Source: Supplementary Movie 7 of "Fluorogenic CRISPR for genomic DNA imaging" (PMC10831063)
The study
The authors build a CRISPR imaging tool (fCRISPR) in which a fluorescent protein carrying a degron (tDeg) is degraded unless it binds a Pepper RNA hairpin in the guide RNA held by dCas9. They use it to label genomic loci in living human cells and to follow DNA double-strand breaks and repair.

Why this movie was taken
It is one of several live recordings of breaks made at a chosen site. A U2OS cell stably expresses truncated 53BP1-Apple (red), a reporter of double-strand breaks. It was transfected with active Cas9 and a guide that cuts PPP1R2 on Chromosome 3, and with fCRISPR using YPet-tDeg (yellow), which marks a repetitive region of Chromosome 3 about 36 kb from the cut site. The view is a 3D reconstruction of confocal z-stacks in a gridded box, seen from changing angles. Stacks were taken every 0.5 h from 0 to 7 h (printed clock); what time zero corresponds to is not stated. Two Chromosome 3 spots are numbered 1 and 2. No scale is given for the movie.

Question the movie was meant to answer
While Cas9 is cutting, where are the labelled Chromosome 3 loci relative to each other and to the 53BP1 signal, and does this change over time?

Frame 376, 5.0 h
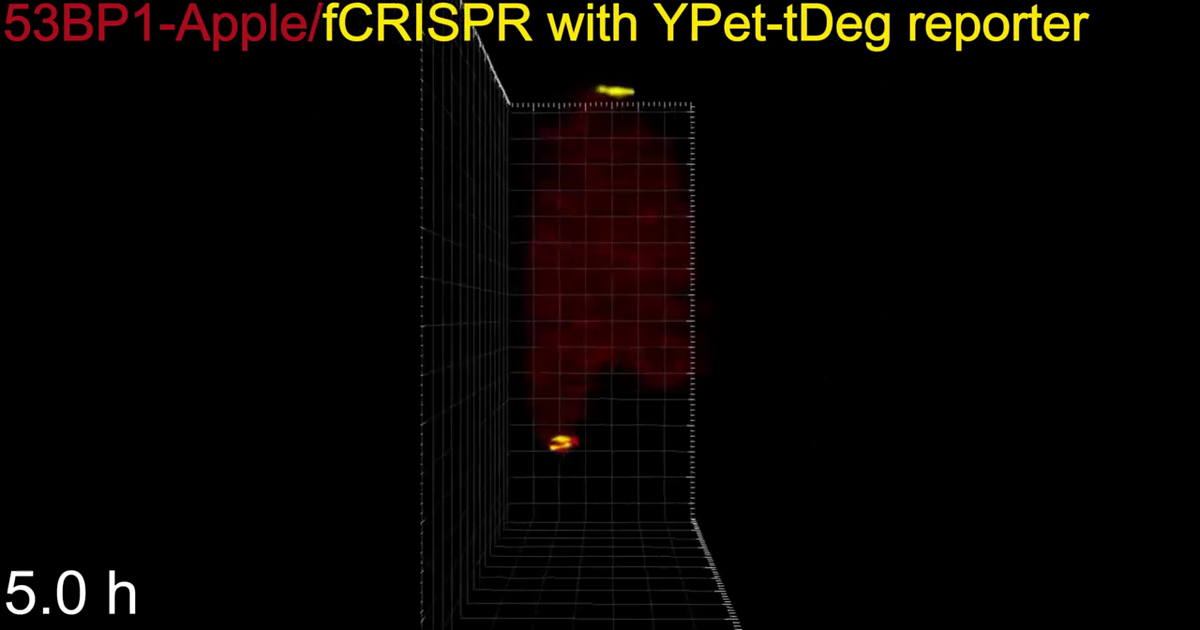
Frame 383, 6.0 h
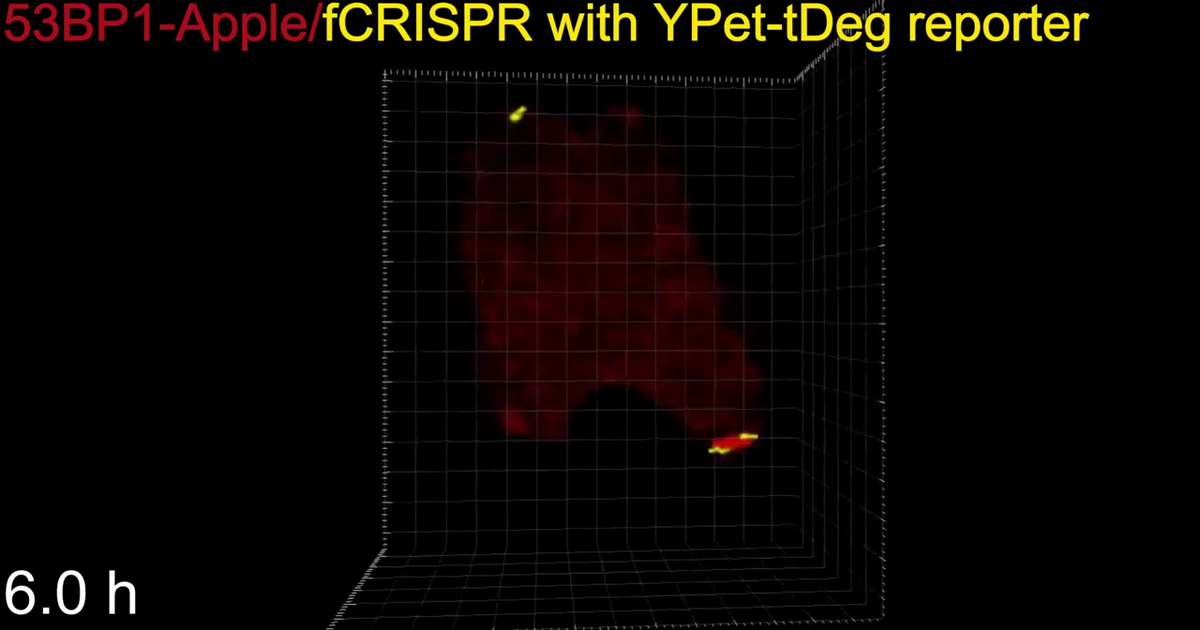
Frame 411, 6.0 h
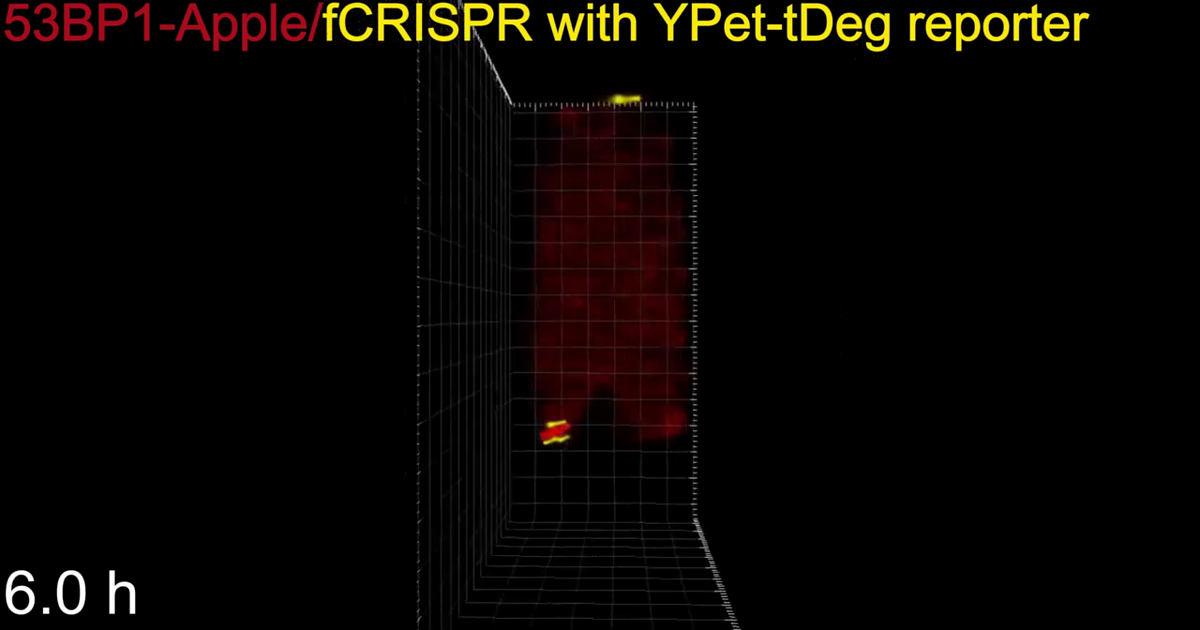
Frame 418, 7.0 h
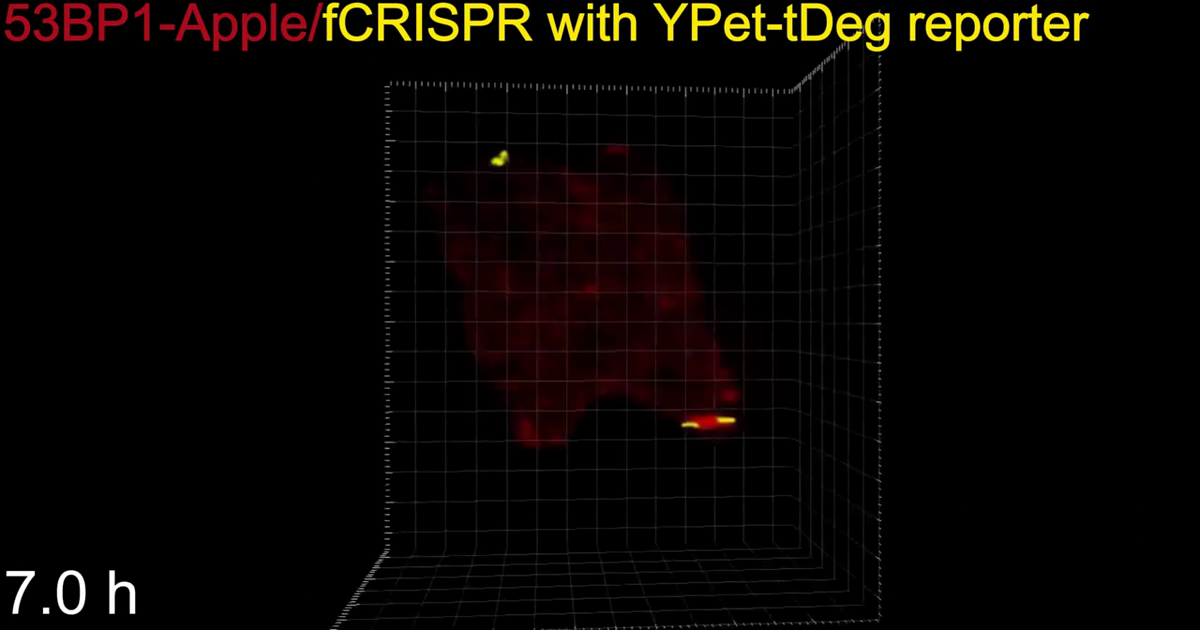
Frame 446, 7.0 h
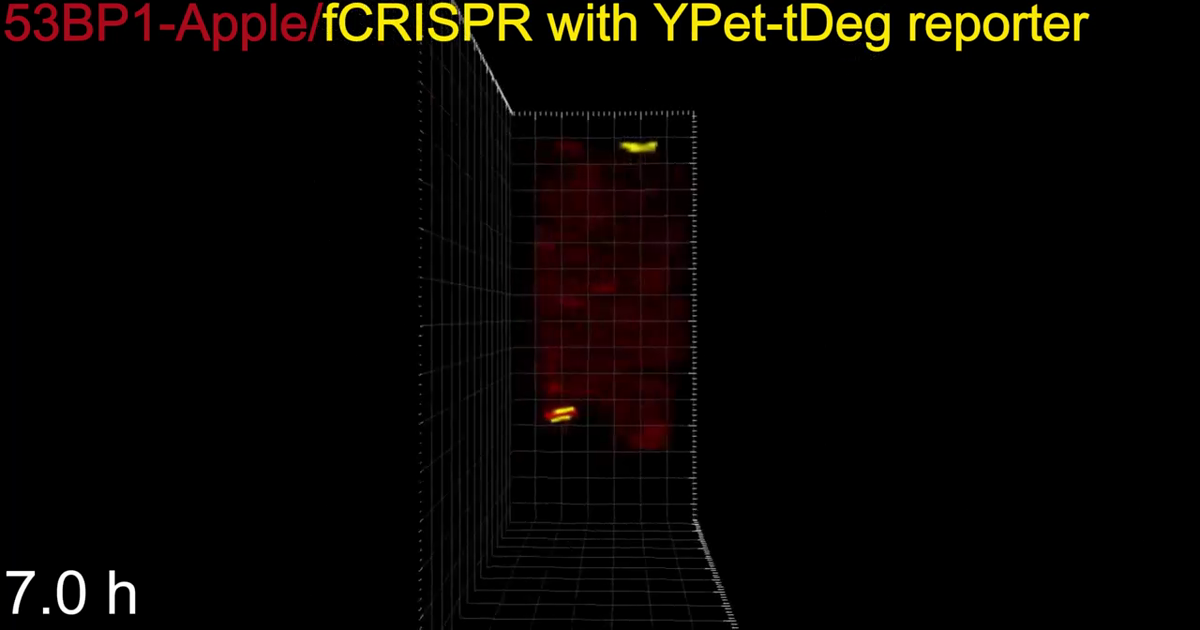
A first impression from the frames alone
One 53BP1 body becomes sandwiched between the copies, with the repeats outside it. Seen: at 1.0-2.5 h 53BP1 overlaps much of the YPet marks, but at 6.0-7.0 h a solid elongated body fills the gap while the marks lie on its opposite flanks, largely free of 53BP1. Because the offsets point in opposite directions, one channel shift cannot explain both. Inference: the cut sides of the two chromosomes face each other in a common body, and the repeats, only about 36 kb away, are left at its surface. This is notable because the modified chromatin around a break usually spans far more than 36 kb in other work, so the repeats should often lie within it. Possible causes are exclusion by the dense dCas9 array, one-sided spreading, a repair compartment bridging the copies, or a rearrangement that changed the distance between repeat and break.

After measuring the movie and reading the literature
Repair protein sits between two separating chromosome spots
In one filmed cell, late in the recording, a single blob of the DNA-break protein 53BP1 lies between two labelled copies of Chromosome 3 with the labels at or beyond its ends, an arrangement the authors themselves show and state.

The arrangement is real, in one cell and at both late time points. At 6 and 7 h a 53BP1 body lies midway between two Chromosome 3 marks (0.46 and 0.52 of the axis), with excess red of 189 and 184 at the midpoint against 18-41 under the marks. The authors' separate-channel panels agree. Plain subtraction can hide red under yellow, so I repeated the measurement with a blend correction: 4 of 4 late marks lie at or near the rim or beyond, against 1 of 14 earlier marks in the cell and 4 of 26 in the three other break movies. Under half coverage occurs in 3 of 4 late marks and 0 of 40 others. The first reader's before-and-after contrast therefore holds in this cell. Weaknesses: one 7 h mark remains 0.74 covered, and the sandwich is less clean in oblique 7 h views.

The mechanism is another matter. No label marks the break or its far side, so 'cut sides face each other' is untested. What can be checked does not favour it: before merging, only 1 of 4 marks had 53BP1 displaced towards its partner, and in Movie 6, the only other cell with two bodies at once, both faced inward at 0 of 4 time points. I also tested and withdrew the idea that repeats normally sit at the edge of their own focus; offsets in Movies 5 and 6 mostly point one way in the image, so channel shift may contribute there. A single shift cannot explain the sandwich.

The best reading, about 0.5, is that the two foci joined and the shared body stayed central while the labelled repeats separated. Two bodies at 1.5 h and one main body from 2 h are seen, except at 3.5 h, which I could not measure. Continuity between images is inferred. Excess red falls at 3-4 h and returns by 5-7 h, so new cutting, documented in another cell, is a serious rival at about 0.25. Display scaling between time points is unknown and z-sampling is coarse.

The claimed tension with wide 53BP1 spreading is mild: those maps are population averages, and 53BP1 is known either to cover or to be excluded from a broken array. Exclusion, one-sided spreading and rearrangement remain untested.

The authors report the finding: their reply to reviewers says 53BP1 'existed between two separated chromosome loci at last', and Supp Fig 18 shows it and names foci fusion. Pairing of 53BP1 foci is known from irradiated cells. What remains is the change in coverage of the repeats, one cell, unexplained.

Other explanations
1. New cutting, with fresh foci touching in the middle. For: peak excess red 206 at 2.5 h, 113 and 94 at 3 and 4 h, then 157, 198, 198 at 5, 6, 7 h; repeated cutting is reported in Supp Fig 17. Against: a single oval. Display scaling per time point is unknown. About 0.25.
2. Resolution, rendering and thresholds (about 2 um z-step, five slices). Could sharpen the gap and enlarge ratios; does not create a central body seen also in the authors' 2D panels. About 0.1 as full cause.
3. Channel misregistration. One translation cannot place the body inward of both marks; it may explain offsets in Movies 5 and 6. Bead correction not found in the Methods passages read. About 0.05.
4. Exclusion by the dCas9 array or one-sided 53BP1 spreading. Untestable here; 0 of 6 Chr 13 marks and 2 of 16 Movie 6 marks at the rim argue against general exclusion. About 0.07.
5. Rearrangement that moved repeat from break: no data. About 0.03.

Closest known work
PMC10831063 (source; opened): same cell, same statement of 53BP1 between the separated loci. Left over: only the measured change in coverage of the repeats, in one cell.
PMC5290537 (opened, passages), nearest outside paper: live pairing of radiation-induced 53BP1 foci. Same pairing of damaged regions; no labelled locus, and no central body between separated loci in the passages read.
PMC9340495 (opened, passages): 53BP1 either overlaps a broken LacO array or is peripheral to and excluded from it. Similar variable relation; there the array itself is cut.
PMC6202423 (opened, passages): 53BP1 over megabase domains by ChIP-seq, so 36 kb should usually be inside a domain; averaged over cells, gives no position within a focus.
PMC12664897 (opened, passages): foci at non-repetitive loci in fixed cells.
Wang et al. 2019 Science (CRISPR LiveFISH): not opened, not found in the searches; the source says it saw similar events.

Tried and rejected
Plain subtraction of yellow from red: it biases the body away from the mark and made even Movie 8, where overlap is clear in Supp Fig 19b, look offset. Replaced by the blend-corrected test.
My first conclusion that the sandwich is just two ordinary edge-placed repeats: withdrawn after the count of 4 of 26.
The towards-partner direction after 2 h is not used as evidence, because sharing one body forces it.
Small 60-75 level red hits beside uncut marks were not counted; no uncut mark passed the body threshold in a check.
A single channel shift for the sandwich: rejected, as the body lies inward of both marks.

